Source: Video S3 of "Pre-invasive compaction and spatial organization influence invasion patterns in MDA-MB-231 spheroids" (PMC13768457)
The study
The authors grow spheroids of MDA-MB-231 human triple-negative breast cancer cells in a commercial basement membrane extract assay and film them by time-lapse z-stack imaging. They ask why invasion patterns reported for this assay vary so much. Each spheroid starts from 3,000 cells in a round-bottom ultra-low attachment well and forms over 72 h; Invasion Matrix (basement membrane extract plus collagen) and medium are then added.

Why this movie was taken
It is the extended recording of one spheroid shown over a shorter interval in a main figure, under standard invasion assay conditions. It is a single phase-contrast view with a 4x objective and no fluorescent marker; the well wall is visible at the edge. Ten focal planes were collected at each time point; which plane is shown is not stated. Frames are about 119 min apart, over about 55 h. Scale bar 500 µm. No clock is printed.

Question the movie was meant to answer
How do the spheroid, its edge and the area around it change, if at all, over the whole recording?

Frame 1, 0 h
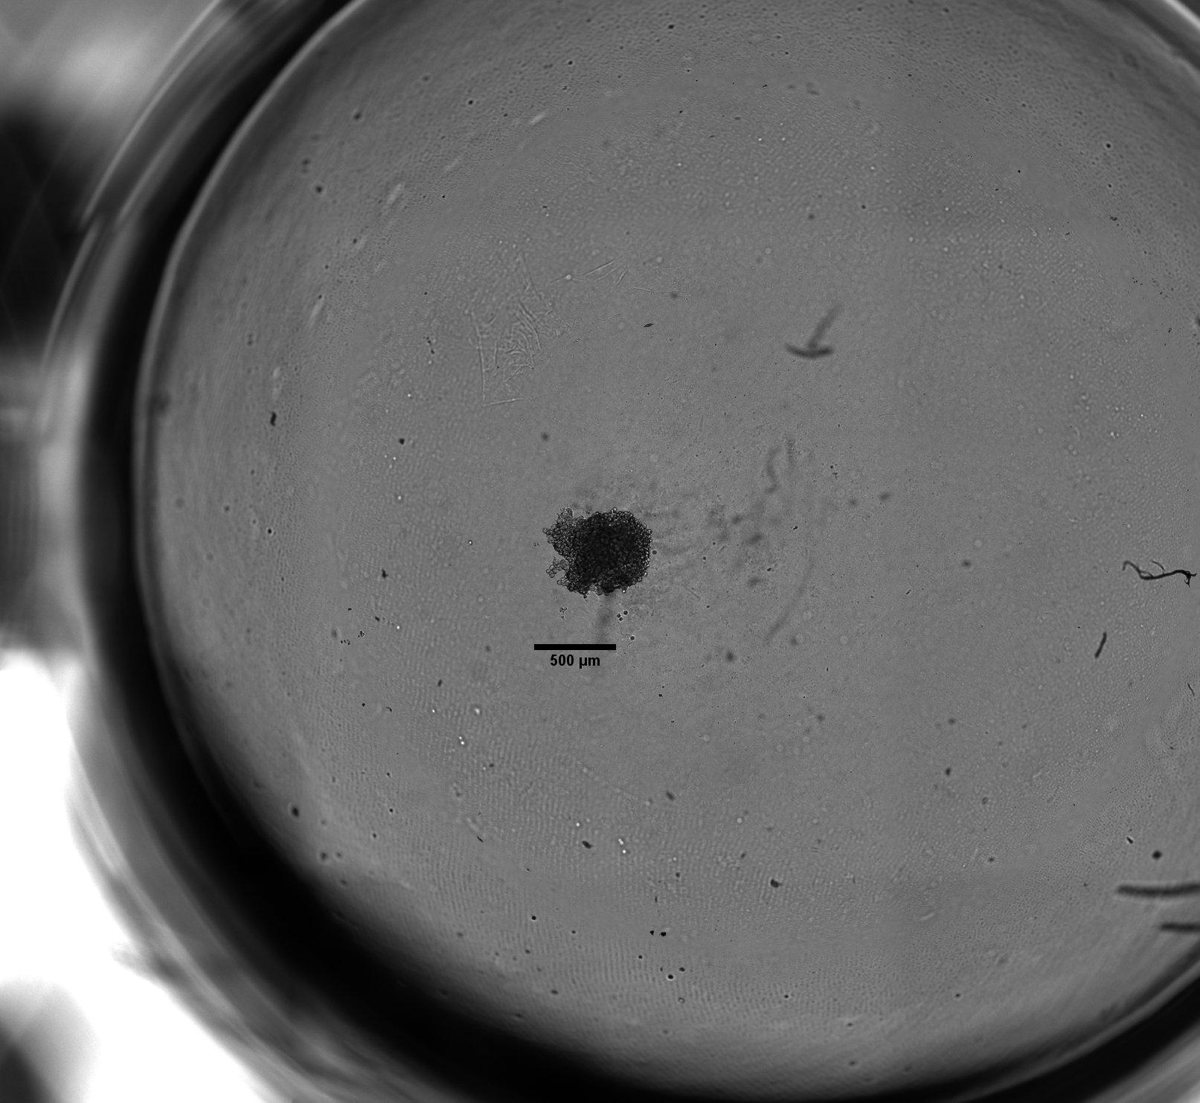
The spheroid is a multicellular aggregate of MDA-MB-231 cells, newly surrounded by basement membrane extract and collagen. These mesenchymal-like cells are known to make little E-cadherin, so they hold together weakly, largely through integrins and matrix they deposit themselves, and often form loose, uneven aggregates. In collagen-containing gels they typically invade by extending protrusions, gripping fibres through integrins, pulling with actomyosin and, where pores are tight, cutting a path with proteases such as MT1-MMP. The assay asks whether cells leave the aggregate this way and in what pattern; pulling on the gel, or settling and spreading on the well floor, could also change the outline.

At the start the cells are still gathered in one aggregate, roughly 600 µm across at its widest. They pack into a dense core that blocks most light, while on one flank they form a looser, lobed fringe where small rounded units, probably single cells, can be made out. This uneven edge most likely reflects incomplete compaction during the 72 h of formation, so it should not be counted as invasion. No elongated cells or strands clearly radiate into the matrix. The faint, blurred material beside the spheroid lies out of focus and could be matrix irregularities, fibres or shed cells; this single plane cannot tell.

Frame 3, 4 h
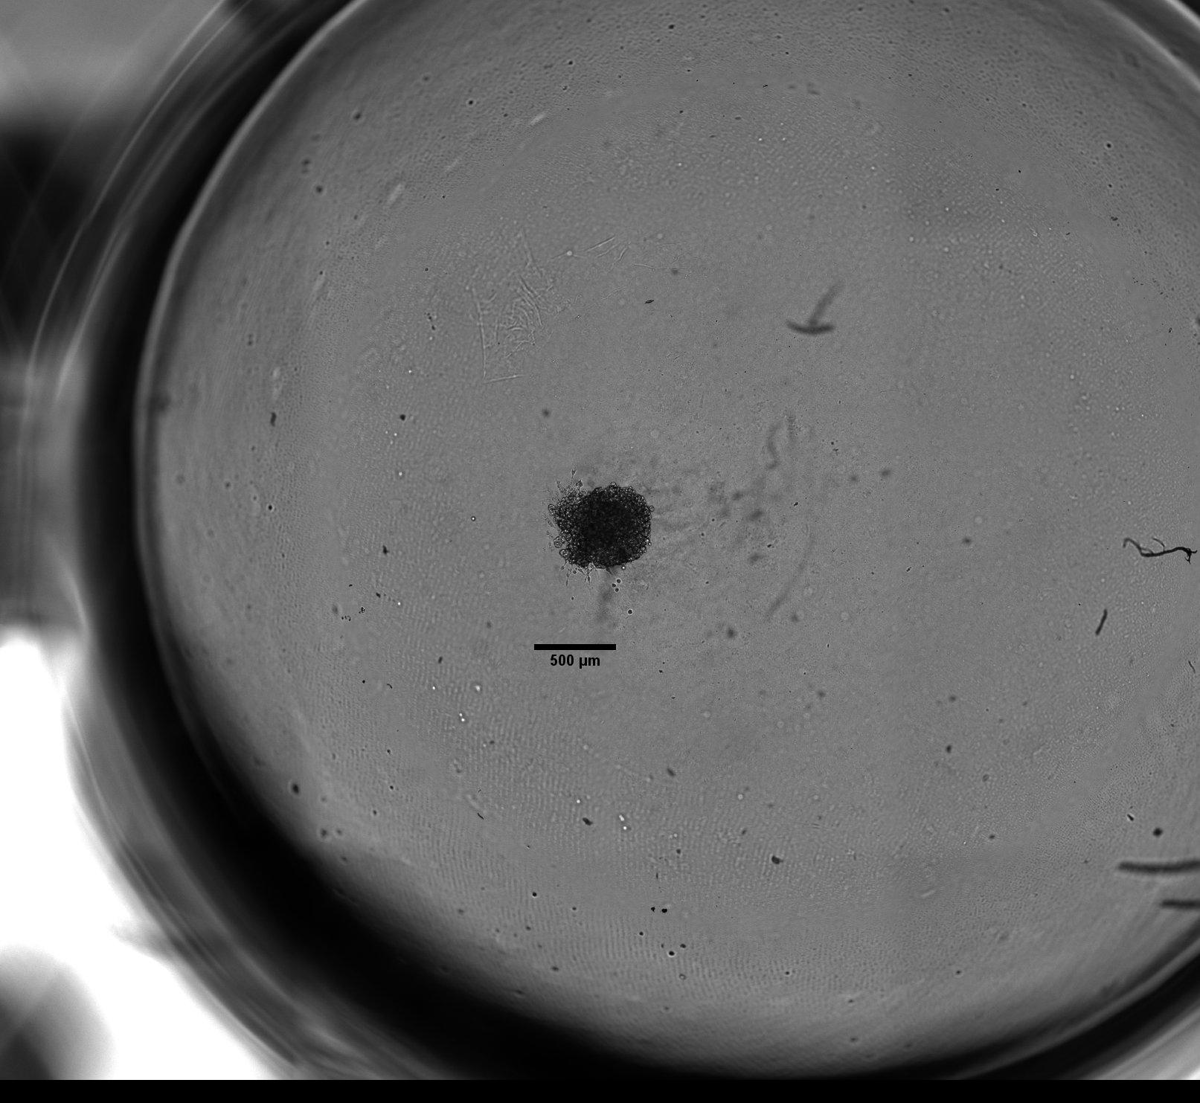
The spheroid is rounding up: cells of the loose flank are closing the gaps between their lobes. The deep notches on that side were still open at 2 h and are largely filled by 4 h, and the aggregate narrows only by about 25 µm, so this looks like local rearrangement of fringe cells more than shrinkage of the whole. Probably these cells crawl over or pull on one another through integrins and actomyosin, continuing the compaction left incomplete during formation.

Invasion is also beginning. A few short, pointed cells stand out from the loose flank by 2 h, and by 4 h slender, spindle-shaped cells lie there and along the neighbouring rim, up to about 150 µm from the dense core.

The gel is probably being pulled in at the same time. Small, sharp, rounded bodies off the rim, perhaps shed cells held in the matrix, move 10–60 µm toward the spheroid, the nearest ones most, while floor marks stay put. Crawling might explain one of them but hardly all. Other tumour spheroids draw collagen inward within 3 h of embedding (PMC4896628). The blurred material stays fixed to the floor marks, so it probably lies on the plastic and cannot report gel movement. The spheroid's apparent displacement is shared by the well, so it is not migration.

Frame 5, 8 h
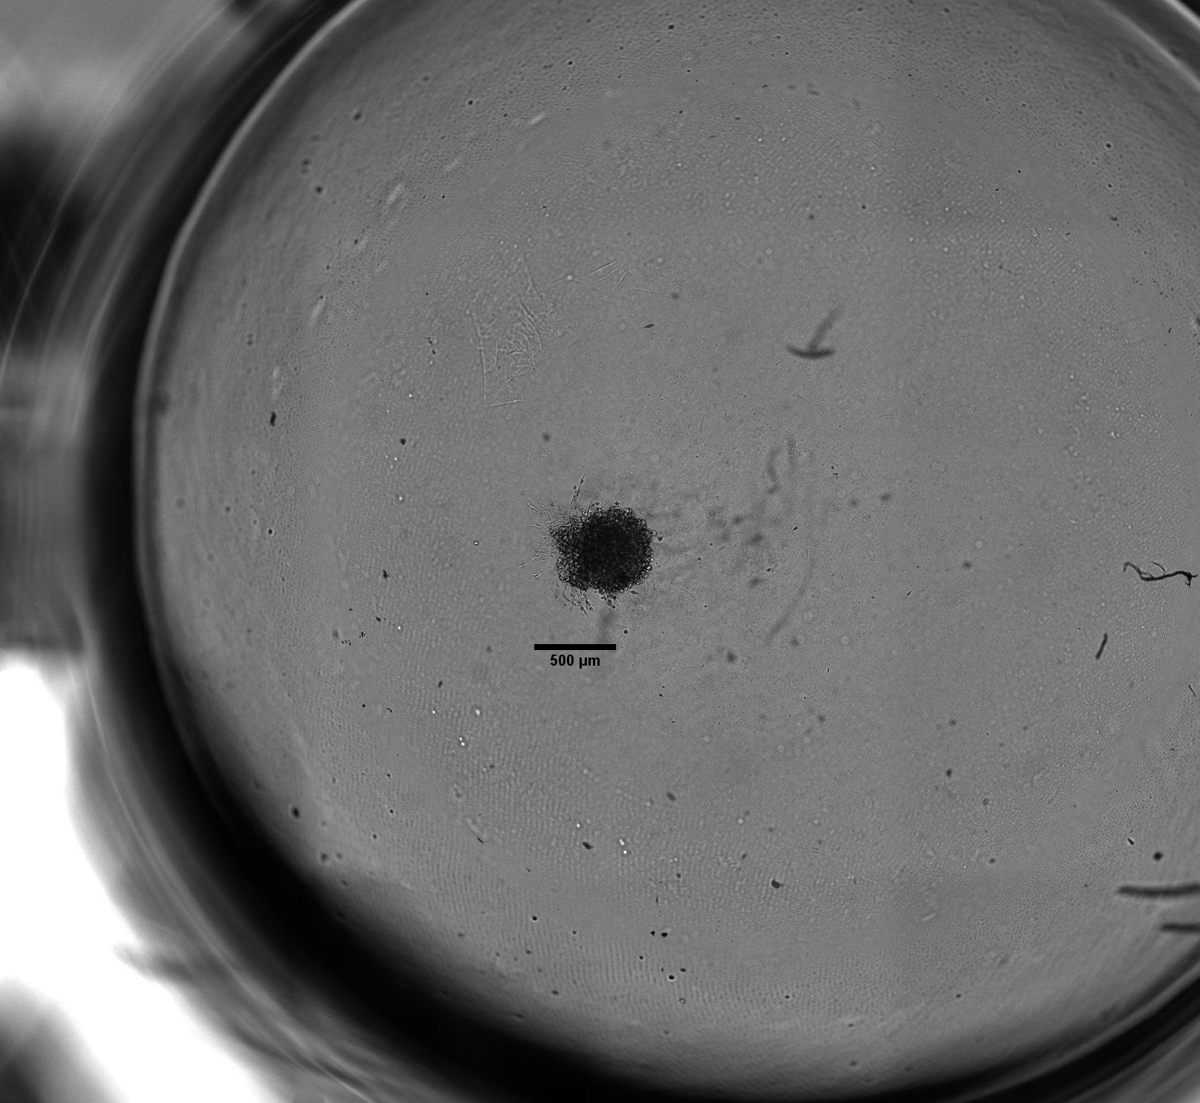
The outermost cells are now invading clearly. The first spindle-shaped cells of 4 h have become many fine projections, mostly on the formerly loose flank and the parts of the rim next to it, and the longest reach roughly 250 µm from the dense core by 8 h. Most look like elongated cells or short files of two or three. Probably rim cells have gripped collagen through integrins and are pulling themselves outward with actomyosin; whether they also cut the matrix cannot be seen. A change in focus could sharpen existing processes, but their lengthening over two frames favours real outgrowth.

The dense core stays about the same width, so few cells can have left it. The opposite flank remains compact, perhaps because its cells adhere more tightly or meet different matrix.

The small rounded bodies in the gel keep moving inward: a cluster beside the rim reaches the spheroid's edge, and others 550–650 µm from its centre move another 10–30 µm. That supports steady gel pulling, which would put matrix around the spheroid under radial tension and give emerging cells taut fibres to follow.

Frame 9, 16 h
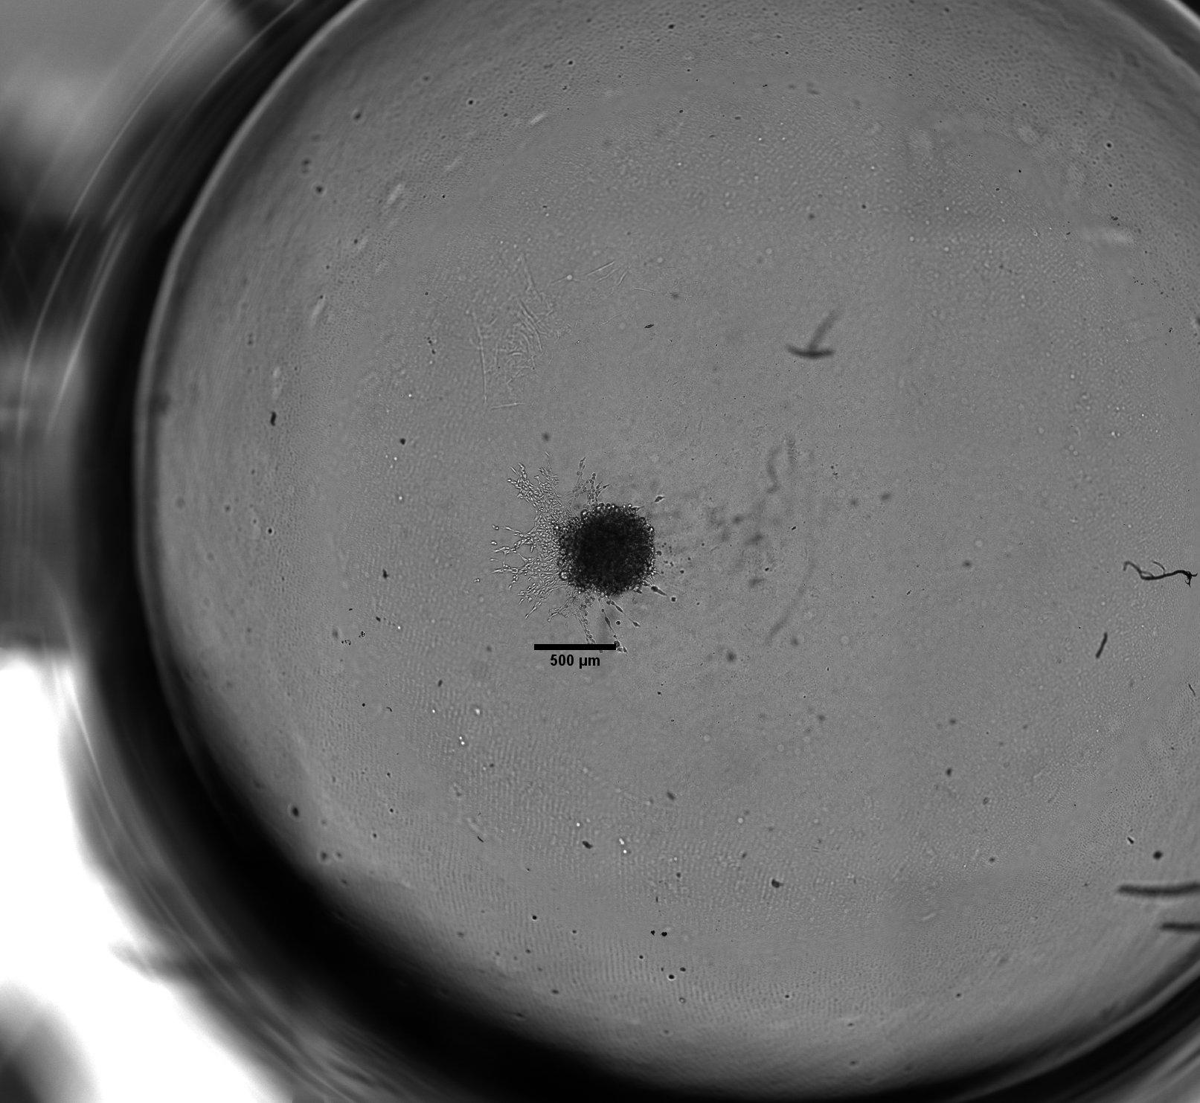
The spheroid has moved from first projections to open invasion, and the invasion is lopsided. From the formerly loose flank, many thin, elongated units that look like cells or short files of cells now fan out radially, the farthest about 450–500 µm from the core. The tips advance fast from 8 to 12 h, by roughly 150–200 µm or 40–50 µm/h, then gain little while the number of cells behind them rises clearly at 14 and 16 h. The early burst is brisk for travel through dense collagen and suggests an easy path: aligned fibres, tracks opened by leading cells, or the gel-floor interface. The cells are sharp in the same plane as marks apparently on the well floor, so crawling there is possible.

Cells on the lower rim next to the fan send dark projections up to about 300 µm, while the opposite flank, compact at 8 h, sends out only shorter ones. The core is rounder and slightly larger, so it shows no sign of depletion.

Small bodies in the gel keep moving toward the spheroid, now also on the fan side, by about 50–100 µm since the start when they lie within roughly 0.75 mm of its centre. Faint fold-like bands have just appeared near the well wall. Together these suggest that cells are drawing in the gel.

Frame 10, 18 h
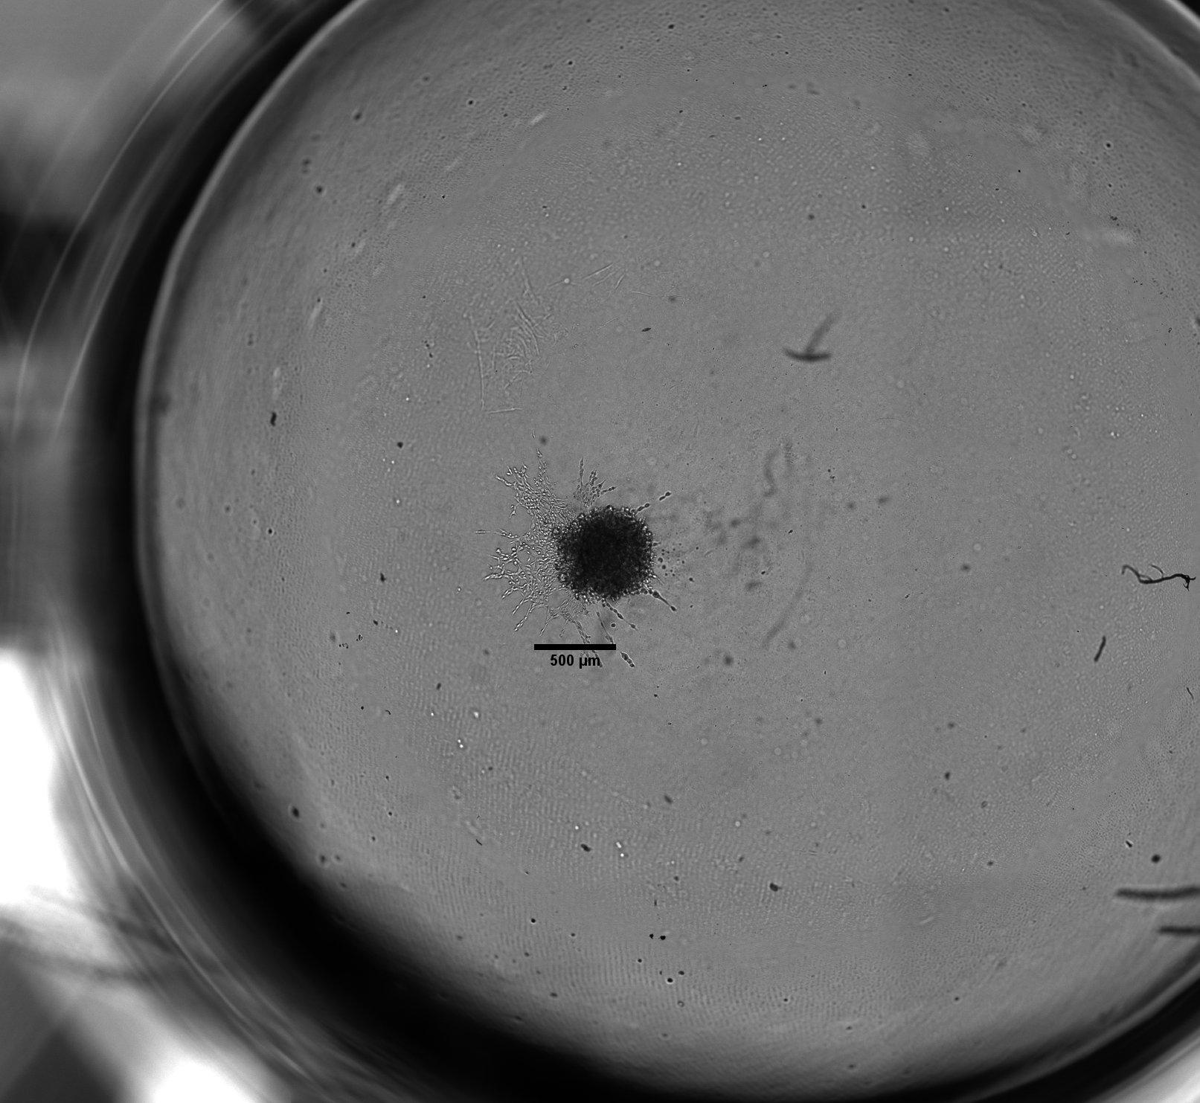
Invasion is becoming less one-sided: cells on the once compact flank now send out more and longer dark, straight projections, several reaching 250–350 µm from the core, about 50–150 µm farther than at 16 h. On the lower rim, a similar dark strand reaches about 430 µm. They look like elongated cells or short files, probably cells following a leader along collagen, though contacts cannot be resolved.

On the formerly loose flank, the fan both fills in and advances. More cells occupy the gaps, some in branching, chain-like rows, while several leading tips gain roughly 50 µm and now lie about 500 µm from the core. That is near 25 µm/h, slower than the burst between 8 and 12 h but faster than the near-standstill that followed it; leaders may have paused while followers caught up.

The fan cells and the straight projections differ in contrast, so they may lie at different depths, perhaps floor and gel.

Small bodies in the gel beyond the opposite flank move another 20–35 µm inward in these two hours, faster than before, so pulling on the gel appears to grow as more cells enter it.

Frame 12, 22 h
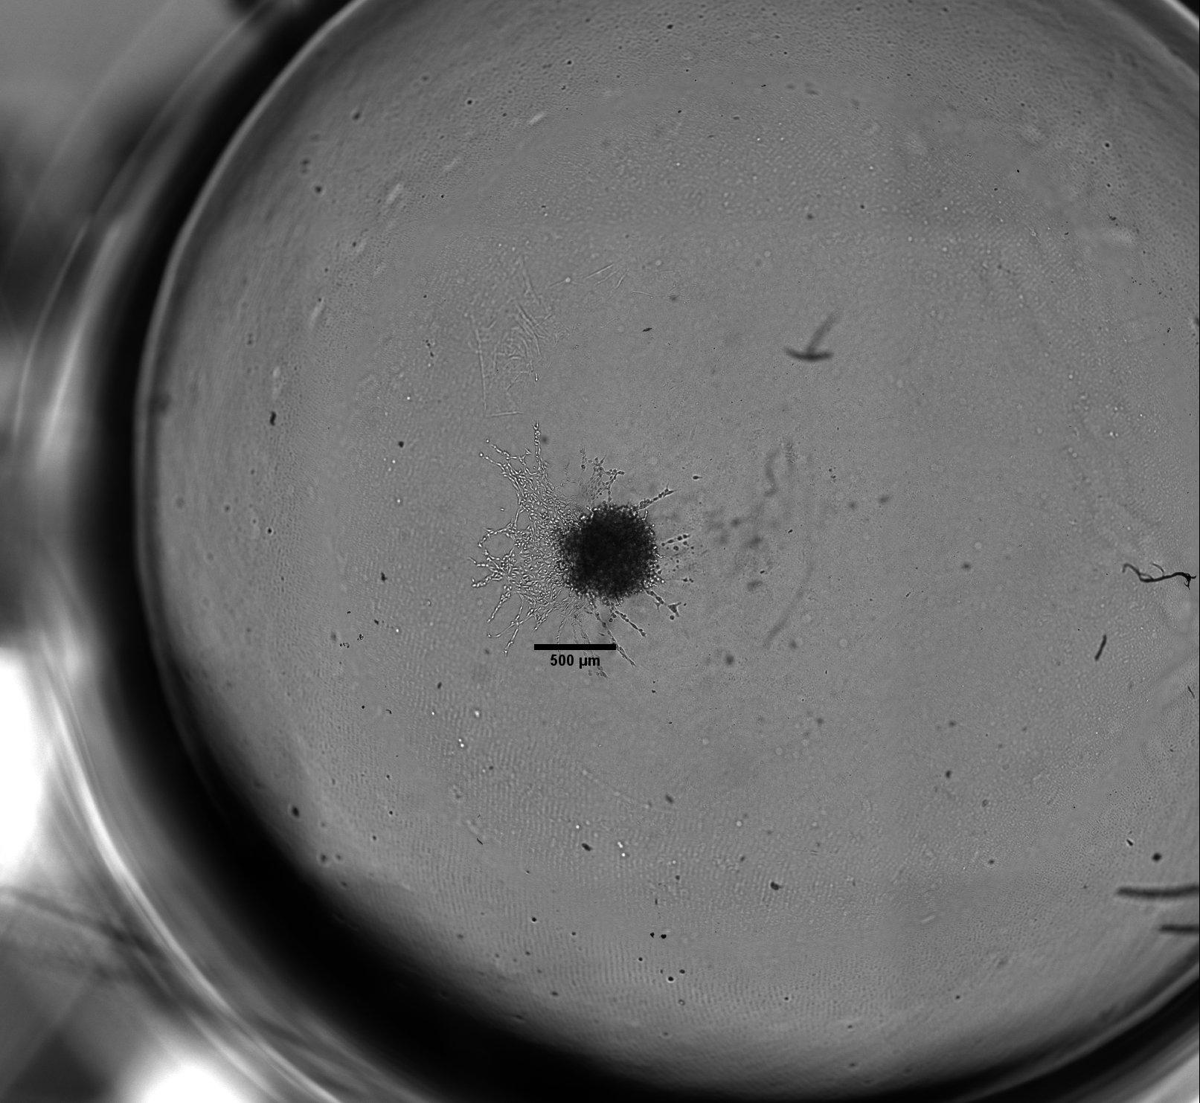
The invasion front keeps advancing. On the fan side, leading tips now lie about 530–650 µm from the core, roughly 40–160 µm farther out over two frames. That is 10–40 µm/h, so some leaders match the first burst while neighbours lag. Behind them, cells line up in beaded, branching rows, and some rows meet to enclose open patches. Such rows suggest cells following one another along shared tracks, perhaps grooves in the matrix or fibres pulled straight by leaders, rather than spreading as a sheet. Cell-cell adhesion could also hold the rows together, but contacts cannot be resolved.

On the opposite flank, the dark projections become more beaded and branched, and a few dots lie beyond their ends; these may be detached cells or parts of strands passing out of focus.

The core has grown by about 4% since 8 h, so cells leaving it have not depleted it. Its centre has shifted about 30 µm away from the fan since the start, roughly 10 µm of that since 18 h; uneven traction could cause this. Bodies within about 750 µm of its centre continue inward, and one near 1 mm has now clearly begun to move, so the pulled zone of gel is widening.

